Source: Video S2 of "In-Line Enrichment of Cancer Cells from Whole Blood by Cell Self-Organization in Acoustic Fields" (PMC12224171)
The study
The authors mix cultured K-562 cells (human myelogenous leukemia line), white blood cells or polystyrene particles into human whole blood, apply an ultrasonic standing wave across a glass-silicon-glass microchannel, and examine where each type ends up. The wave is a half wavelength across the 375 µm channel width, with its pressure node at the channel centre and antinodes at the walls.

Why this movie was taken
Most experiments use continuous flow; this one is listed as blood and cells at stopped flow. It is a single fluorescence-microscope view. K-562 cells (boxed and labelled in the first frame) are bright; in the paper they are stained with green CMFDA. The surrounding grey is blood. Dashed lines mark the channel walls, at top and bottom. A label shows acoustic actuation OFF or ON. The printed clock runs from 0 to 990 ms, about 10 ms per frame. Scale bar 100 µm. The exact blood dilution, frequency and voltage for this movie are not stated.

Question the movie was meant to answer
How do the blood and the K-562 cells respond over time, and relative to each other, when the sound is applied?

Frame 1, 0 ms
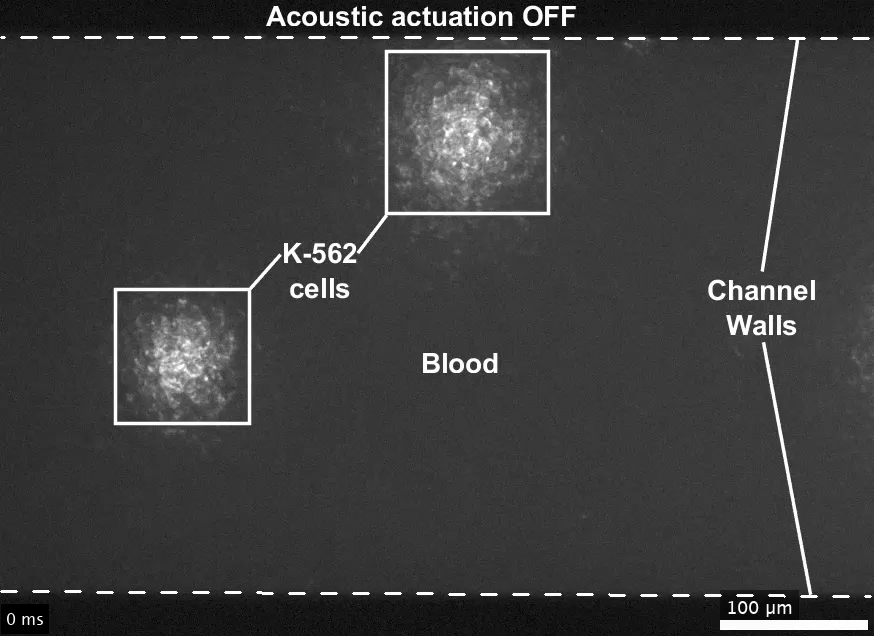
The suspension is at rest with the sound off: red cells fill the channel from wall to wall, and the K-562 cells sit wherever they happened to stop, one about 60 µm from a side wall and the other about 30 µm from the midline. A third is probably just out of view, judging by a faint glow at the field's edge. The even grey blood shows no band or cell-free layer yet.

K-562 cells are typically 15–20 µm across, but each CMFDA glow spans roughly 70–100 µm. Crowded red cells probably scatter and absorb the light of a buried cell, and the mottled, net-like texture is probably red cells lit from behind. A small cluster of K-562 cells is also possible, so the glow marks position rather than cell size.

Red cells make up about 40–45% of undiluted blood and are denser and stiffer than plasma. In dilute suspension, sound drives both cell types toward the pressure node, the larger ones usually faster because the force scales with volume. In crowded blood, neighbours collide and displaced plasma must flow back between them. The experiment asks whether K-562 cells still focus at the midline, travel with the blood, or are displaced by the red cells, whose acoustic contrast is probably higher.

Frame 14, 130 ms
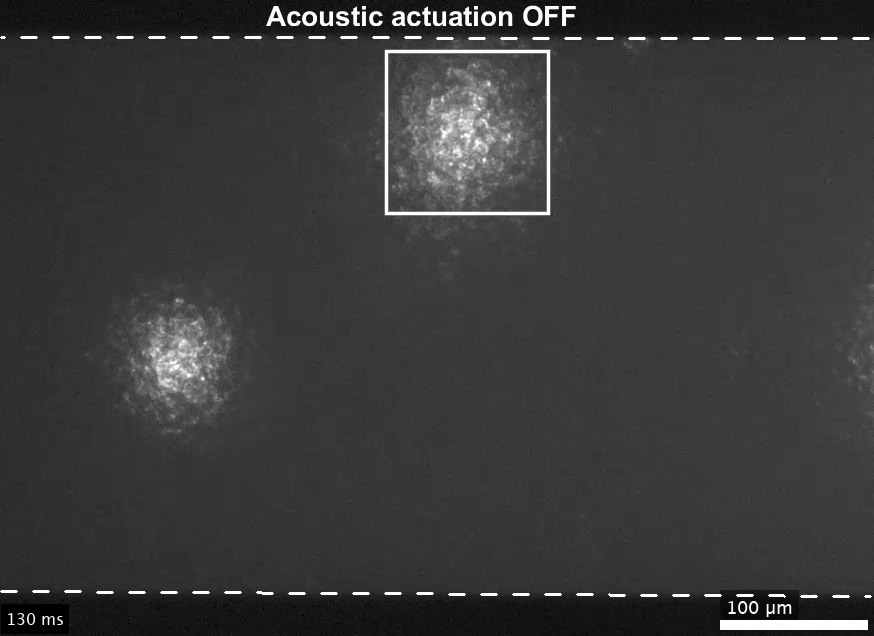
With the sound still off, the blood and K-562 cells hold their places across the channel. Neither labelled glow moves measurably toward the midline or a wall, and the red cells still fill the full width with no band or plasma-rich layer. Over 130 ms the K-562 glows creep together along the channel by only a few micrometres, and the faint third glow enters slightly further, which supports its being another cell. That shared lengthwise drift is probably leftover flow after the pump stopped, carrying the suspension as a whole.

The fine mottling within each glow changes partly while its overall outline persists, probably because nearby red cells shift slightly relative to the buried light source. Diffusion and settling are far too slow to matter for cells this large over a tenth of a second. This gives a clean baseline: any rapid crosswise movement after the sound starts can be attributed to it.

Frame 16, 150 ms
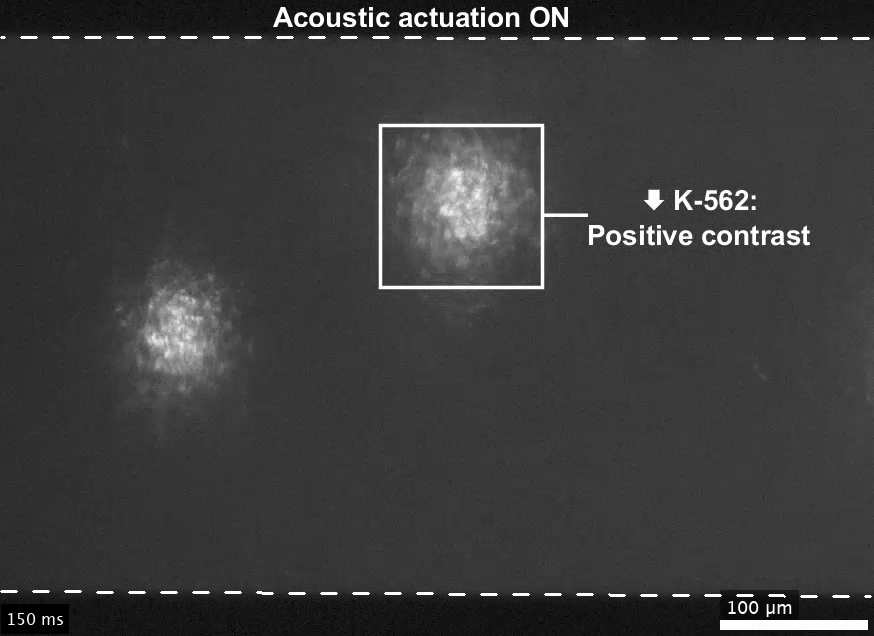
The sound is now driving K-562 cells toward the pressure node, so at first they behave as positive-contrast particles. In 20 ms the boxed glow moves about 50 µm inward, while the other covers roughly 18 µm from the opposite side of the midline and slows as it nears it. Converging from both sides rules out a uniform drift of the blood.

The boxed cell holds about 2.5 mm/s, more than twice the other's speed. In an ideal half-wave field, the force peaks midway between wall and node and vanishes at the node; their positions fit that profile.

The glow texture streaks crosswise, most clearly at first, probably from motion during exposure. Red cells may be moving too, but the streaks do not show which way. The blood still shows no clear band or cell-free layer, so whether K-562 cells are outrunning it or being partly carried remains open.

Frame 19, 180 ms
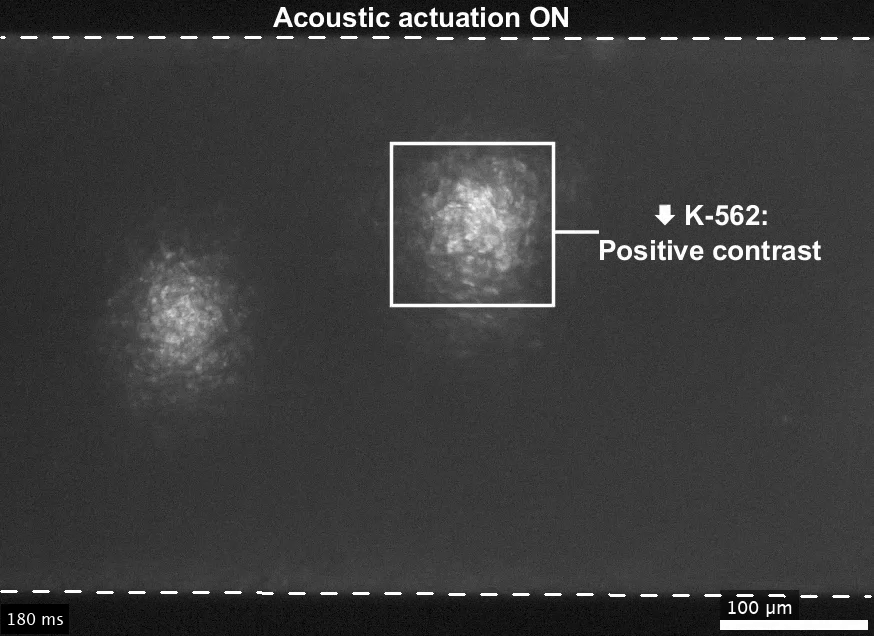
The K-562 cells are still heading for the pressure node, but the boxed one slows far more than the ideal force profile predicts. It covers only about 13 µm in 30 ms, roughly 0.4 mm/s against 2.5 mm/s before, although it is still about 60 µm from the midline, where the force should be near 85% of its peak. So position alone, my earlier explanation, is not enough. Red cells are probably converging ahead of it, raising local resistance and pushing plasma outward against it. The other K-562 cell reaches the midline, and its glow dims, perhaps screened by gathering red cells.

Two signs suggest that the blood is rearranging. A small bright speck moves about 35 µm away from the midline toward a wall, consistent with plasma backflow, though a particle of opposite contrast would do the same. A faint lighter margin also appears along both walls, probably where red cells are thinning, but there is no sharp cell-free layer yet.

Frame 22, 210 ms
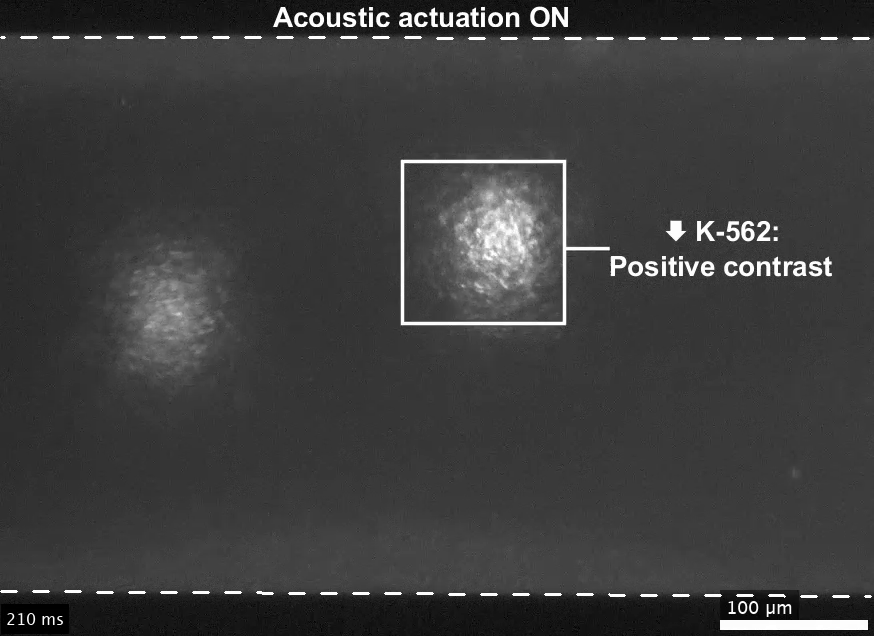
The sound is separating blood into a red-cell-rich core and plasma-rich margins. The lighter strips along both walls have widened to roughly 30–40 µm, probably because fewer red cells there absorb the background fluorescence. Their borders are still diffuse, and one bulges inward, so red cells are still leaving unevenly.

The boxed K-562 cell remains inside the darker core. It creeps another 12 µm or so toward the node, still near 0.4 mm/s, and stops about 50 µm short. This steady slow speed fits a cell working through crowded, converging red cells. The other K-562 cell stays at the midline and dims further, consistent with screening by packed red cells.

The two K-562 cells also separate lengthwise by about 25 µm, which uniform drift cannot explain; local flows are probably developing as cells and plasma exchange places. The bright speck travels outward another 37 µm. It moves in the same crosswise direction as the boxed cell, so a local swirl could contribute to both movements.

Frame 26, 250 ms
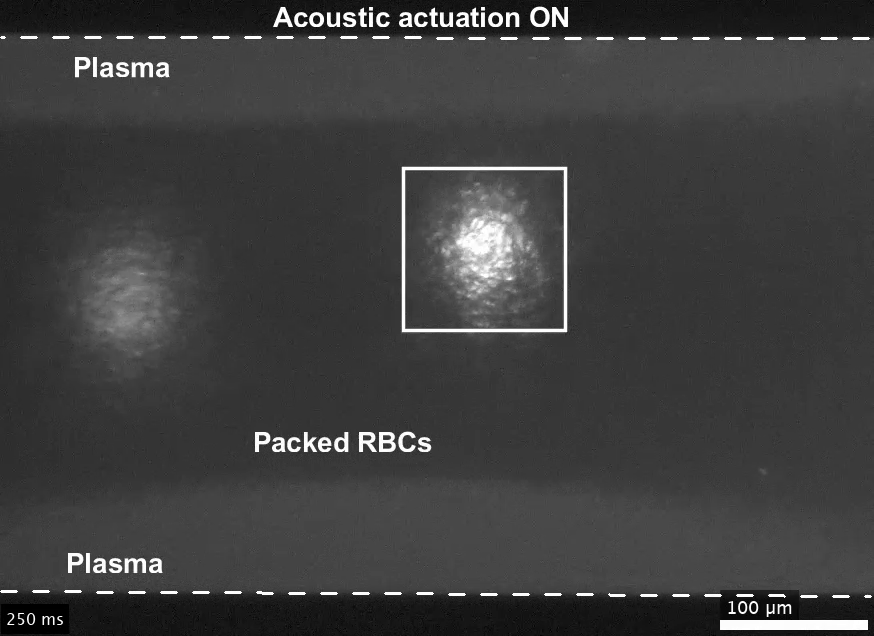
The red cells have now packed into a distinct core, and the K-562 cells no longer focus toward the node. The plasma layers widen to roughly 55–75 µm with a sharper core edge, confirming the earlier reading of the lighter margins. The core fills about two-thirds of the channel width where narrowest. If the blood were near 40–45% red cells, this would mean packing to about 60–70%, tight enough to greatly raise resistance.

The boxed K-562 cell gains only a few micrometres by about 230 ms, then stalls some 45 µm short of the node. The other leaves the midline, moving about 10 µm outward and 28 µm lengthwise. Crowding alone could explain the stall, but not the departure. Dense red cells may now act as the effective medium, cancelling or reversing the K-562 contrast. However, the core is lopsided and has shifted the same way, while the bright speck also drifts lengthwise, so flow could be carrying this cell.

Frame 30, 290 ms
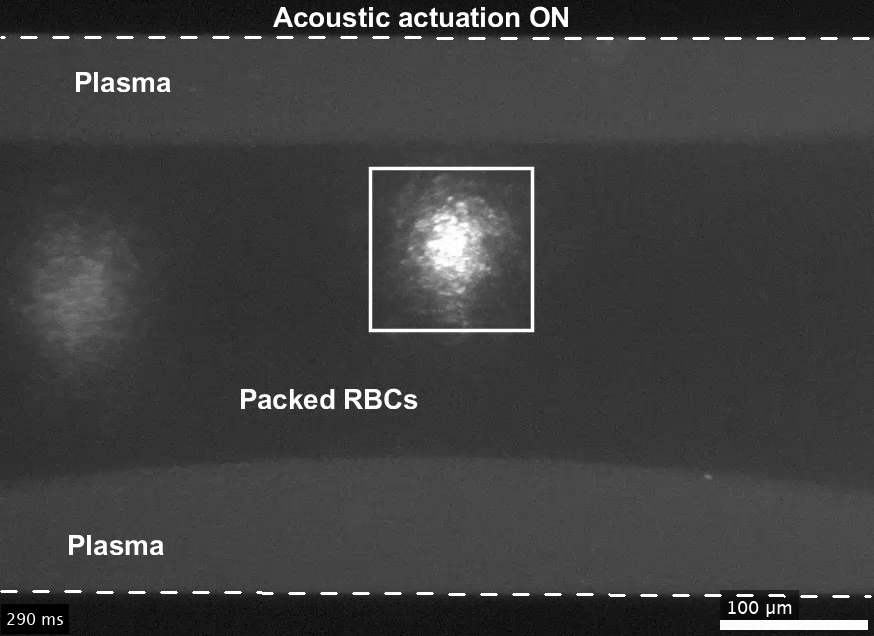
The red-cell core keeps compacting, and the boxed K-562 cell is not following it inward. Both plasma layers thicken by about 15 µm, to roughly 70 and 90 µm, leaving the core about 57% of the channel width where narrowest. Edge advance has slowed since the last interval, as expected when plasma must escape through ever tighter red cells.

The boxed K-562 cell stays about 50 µm from the node while the nearest core edge closes from about 80 to 70 µm away. Red cells near that edge are therefore gathering toward the node faster than it is. The other K-562 cell probably drifts a few micrometres farther outward although the core is no longer shifting sideways, so bulk displacement explains it less well. Weak or reversed K-562 contrast within packed red cells fits both, though crowding could still hold the boxed cell.

Lengthwise, both K-562 cells and the speck move the same way by roughly 23–37 µm, so much of that motion is shared, uneven flow. The retreating core edge reaches the speck, which barely moves crosswise.

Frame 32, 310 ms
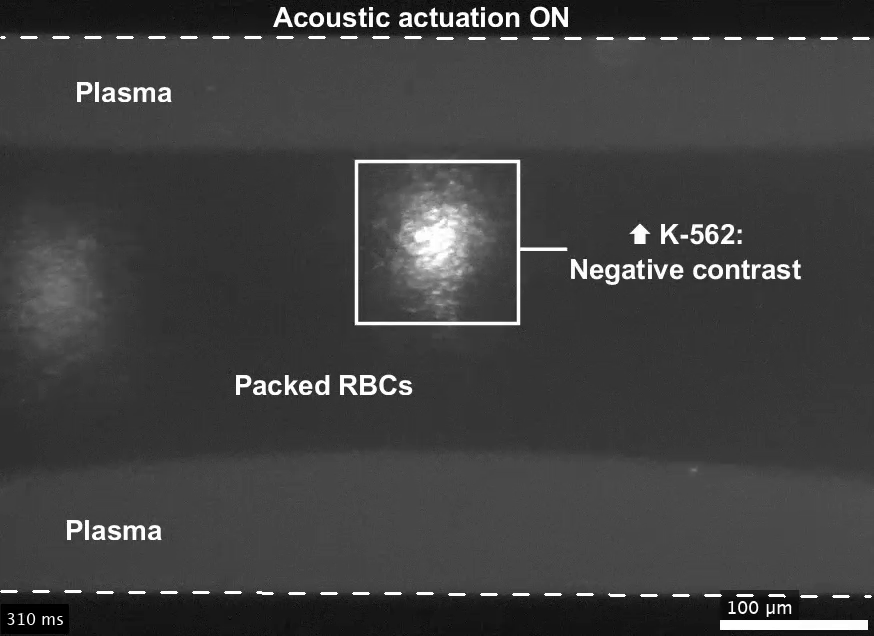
The red-cell core tightens further while the boxed K-562 cell probably begins to drift outward inside it. Each core edge advances about 5 µm, more slowly than before, leaving the core about 54% of the channel width where narrowest. The boxed K-562 glow shifts only 1–4 µm toward the nearer wall, mostly in the last 10 ms, so this frame alone barely shows a reversal. The authors' new label reads it as negative contrast. An outward force is plausible: crowding or drag from the inward-moving red cells could slow or carry the cell inward, but not push it outward. Expelled plasma could still contribute. The other K-562 cell shows no clear crosswise motion.

The speck now turns inward, riding the core edge about 5 µm. This weakens the idea that it is a negative-contrast particle in plasma and favours earlier transport by backflow. All three objects still drift lengthwise together by 10–13 µm.

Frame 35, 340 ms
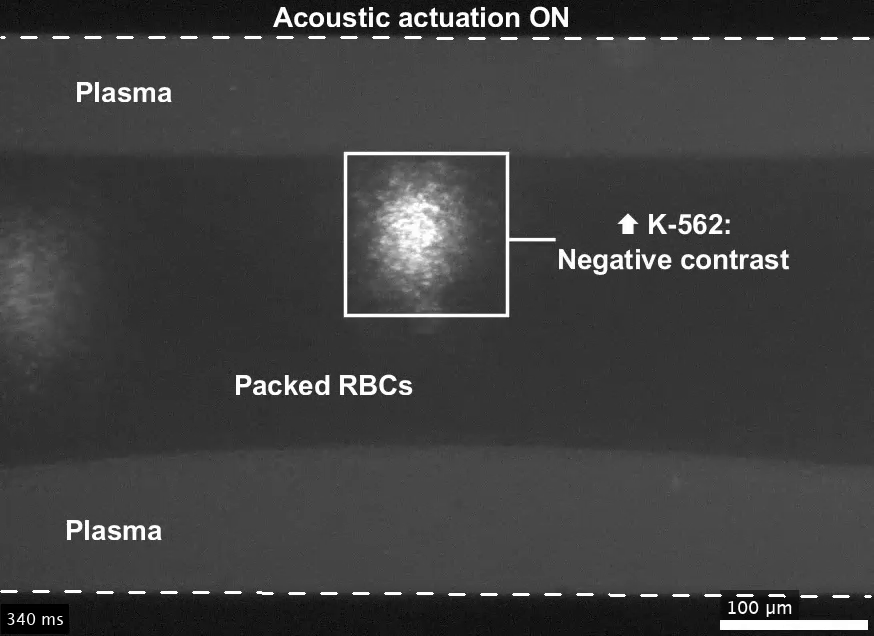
The boxed K-562 cell is now clearly moving against the red cells, outward while they still pack inward. Its glow drifts another 3–5 µm toward the nearer wall, about 0.1–0.2 mm/s, to some 55 µm from the node. The core edge on that side advances about 4 µm inward, so the gap between them closes by roughly 8 µm. This strengthens the reversed-contrast reading: stiff, dense red cells probably respond more strongly to the sound and displace the K-562 cell. The core narrows to about 52% of the channel width. The other K-562 cell, near the node where force is weak, shows no clear crosswise shift as it drifts out of view.

Escaping plasma or circulation could still help. A faint particle in the plasma beside the boxed cell drifts about 14 µm lengthwise, opposite to both K-562 cells, so the core and that plasma are shearing past each other. The bright speck leaves the core edge, moving about 7 µm back into plasma as it dims, so its inward ride was brief and its contrast remains unresolved.

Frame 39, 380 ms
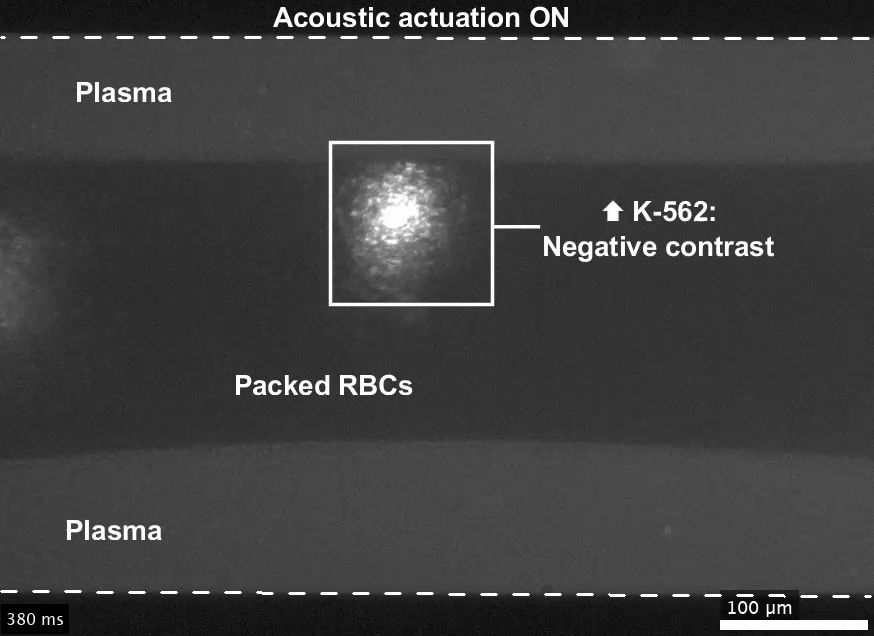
The boxed K-562 cell keeps moving outward through the red cells while they still pack toward the node. Its glow shifts about 7–10 µm toward the nearer wall, roughly 0.2 mm/s, as the core edge ahead advances some 4 µm inward, leaving the core about half the channel width. A compact bright patch stands out in the middle of the glow, but similar patches have come and gone since about 280 ms as red cells rearrange around the cell, so its width does not separate one cell from a small cluster. The other K-562 cell is too cut off by the field's edge to judge.

In the opposite plasma layer, the speck runs about 33 µm outward, near 0.8 mm/s. Simple displacement by the slow core edge cannot explain that speed, so backflow alone is not enough: negative contrast in plasma or local circulation is likelier. It stays blurred as it runs, after being sharp at the core edge, so it has probably changed depth. That favours circulation turning between floor and lid. The K-562 cell shows no such rapid motion, fitting a weak outward force resisted by packed red cells.

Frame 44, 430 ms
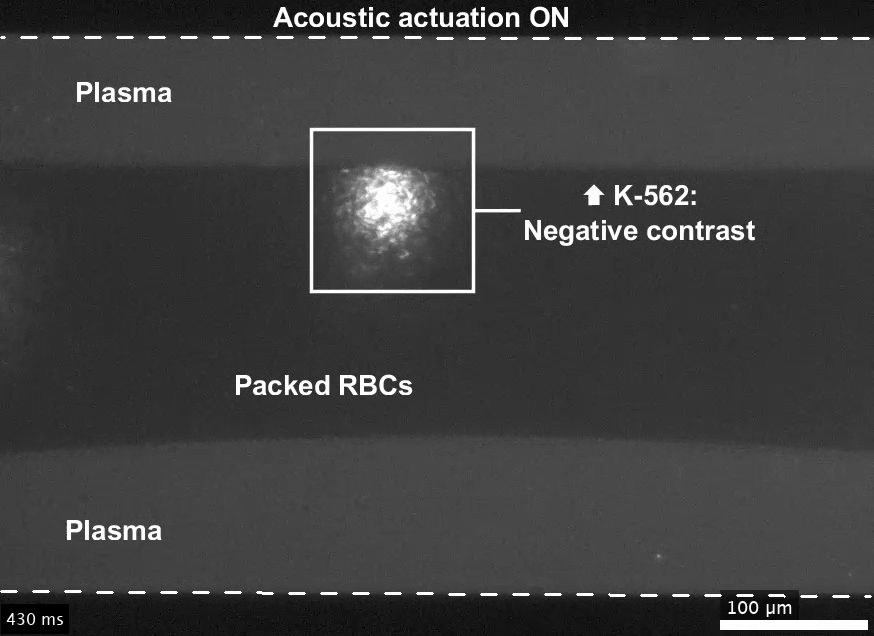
The boxed K-562 cell keeps moving outward as the red cells pack inward, and it is nearing the edge of the core. Its glow shifts another 6–9 µm toward the nearer wall, still 0.1–0.2 mm/s, to about 75 µm from the node. The core edge comes about 5 µm the other way, so their separation falls from roughly 37 to 26 µm. The core now fills about 48% of the channel width.

The K-562 halo ends abruptly at the core edge and shrinks on the node side, supporting scattering by red cells as the source of the enlarged glow. Its bright centre breaks into changing patches, as expected if red cells are shifting past a buried light source.

In the opposite plasma layer, the speck moves another 18 µm outward but slows from about 0.5 to below 0.2 mm/s, ending some 26 µm from the wall. A negative-contrast particle would slow near the antinode, but circulation meeting the wall could do the same. The speck also comes back into sharp focus as it slows, so it is probably changing depth, which fits a turning flow better.

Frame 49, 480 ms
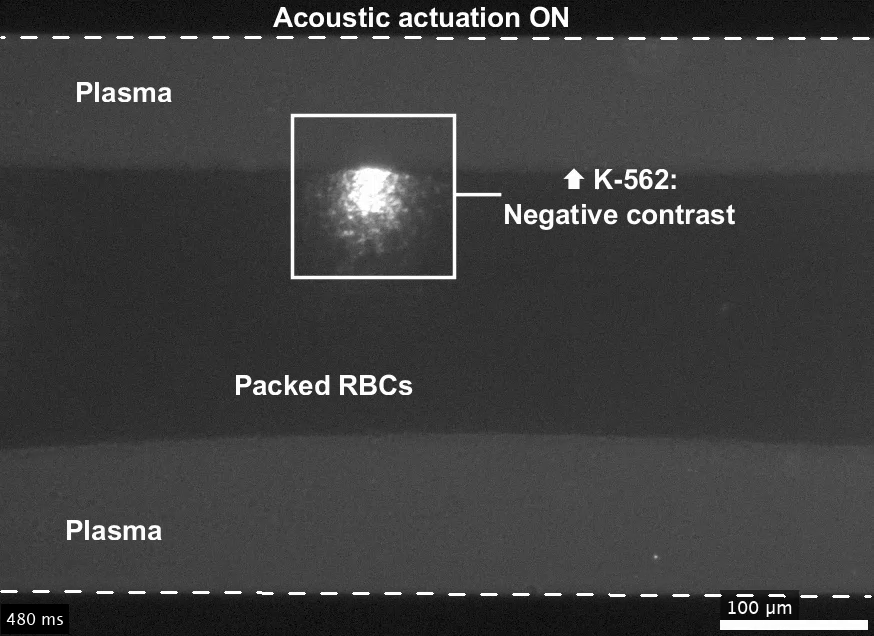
The boxed K-562 cell reaches the boundary of the red-cell core, still moving outward while the last plasma is squeezed from between the red cells. Its glow shifts about 5–10 µm farther toward the nearer wall, 0.1–0.2 mm/s, to roughly 80–87 µm from the node. The core edge advances only about 3 µm inward, leaving the core about 48% of the channel width. The glow's brightest part now presses against the edge as a cap, with a fainter tail behind it, probably because few red cells screen its plasma-facing side.

The cell has not visibly entered plasma. If packed red cells reverse its contrast, it should become positive-contrast again in plasma and be pushed back, so the edge may hold it.

The speck stalls about 25 µm from the opposite wall, where an ideal outward force should still be about 40% of its peak. This weakens the negative-contrast explanation; circulation, wall drag or sticking to the glass could explain the stop.

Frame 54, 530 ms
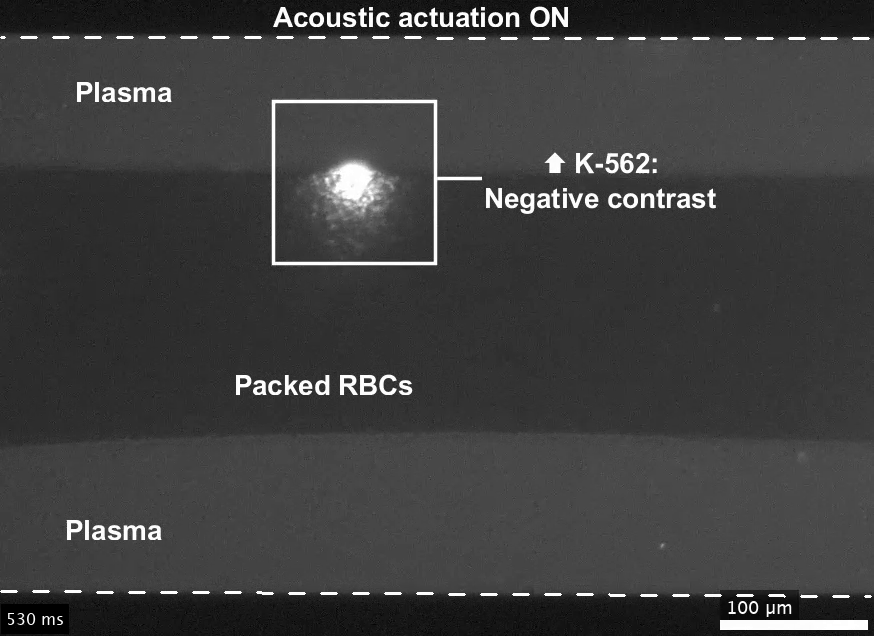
The boxed K-562 cell begins to emerge from the red-cell core into plasma. Its glow shifts another 3–6 µm outward, to roughly 90 µm from the node; at about 0.1 mm/s it is slower than when it crossed the core. The cap, previously flattened along the core edge, becomes a smooth dome bulging about 5–8 µm into plasma, while a mottled tail remains among red cells. That contrast again fits unscreening, though glare could exaggerate the bulge.

The core has almost finished compacting: its edges shift by only 1–3 µm, leaving it about 47% of the channel width. Continued K-562 movement with so little plasma being expelled favours an outward acoustic force over backflow. The cell now probably straddles two media, pushed outward by packed red cells and inward on its plasma side, which would fit the slowing, so it could settle at the interface.

The speck turns back about 7 µm toward the node, which rules out firm sticking and further weakens the negative-contrast reading; circulation within plasma now fits better.

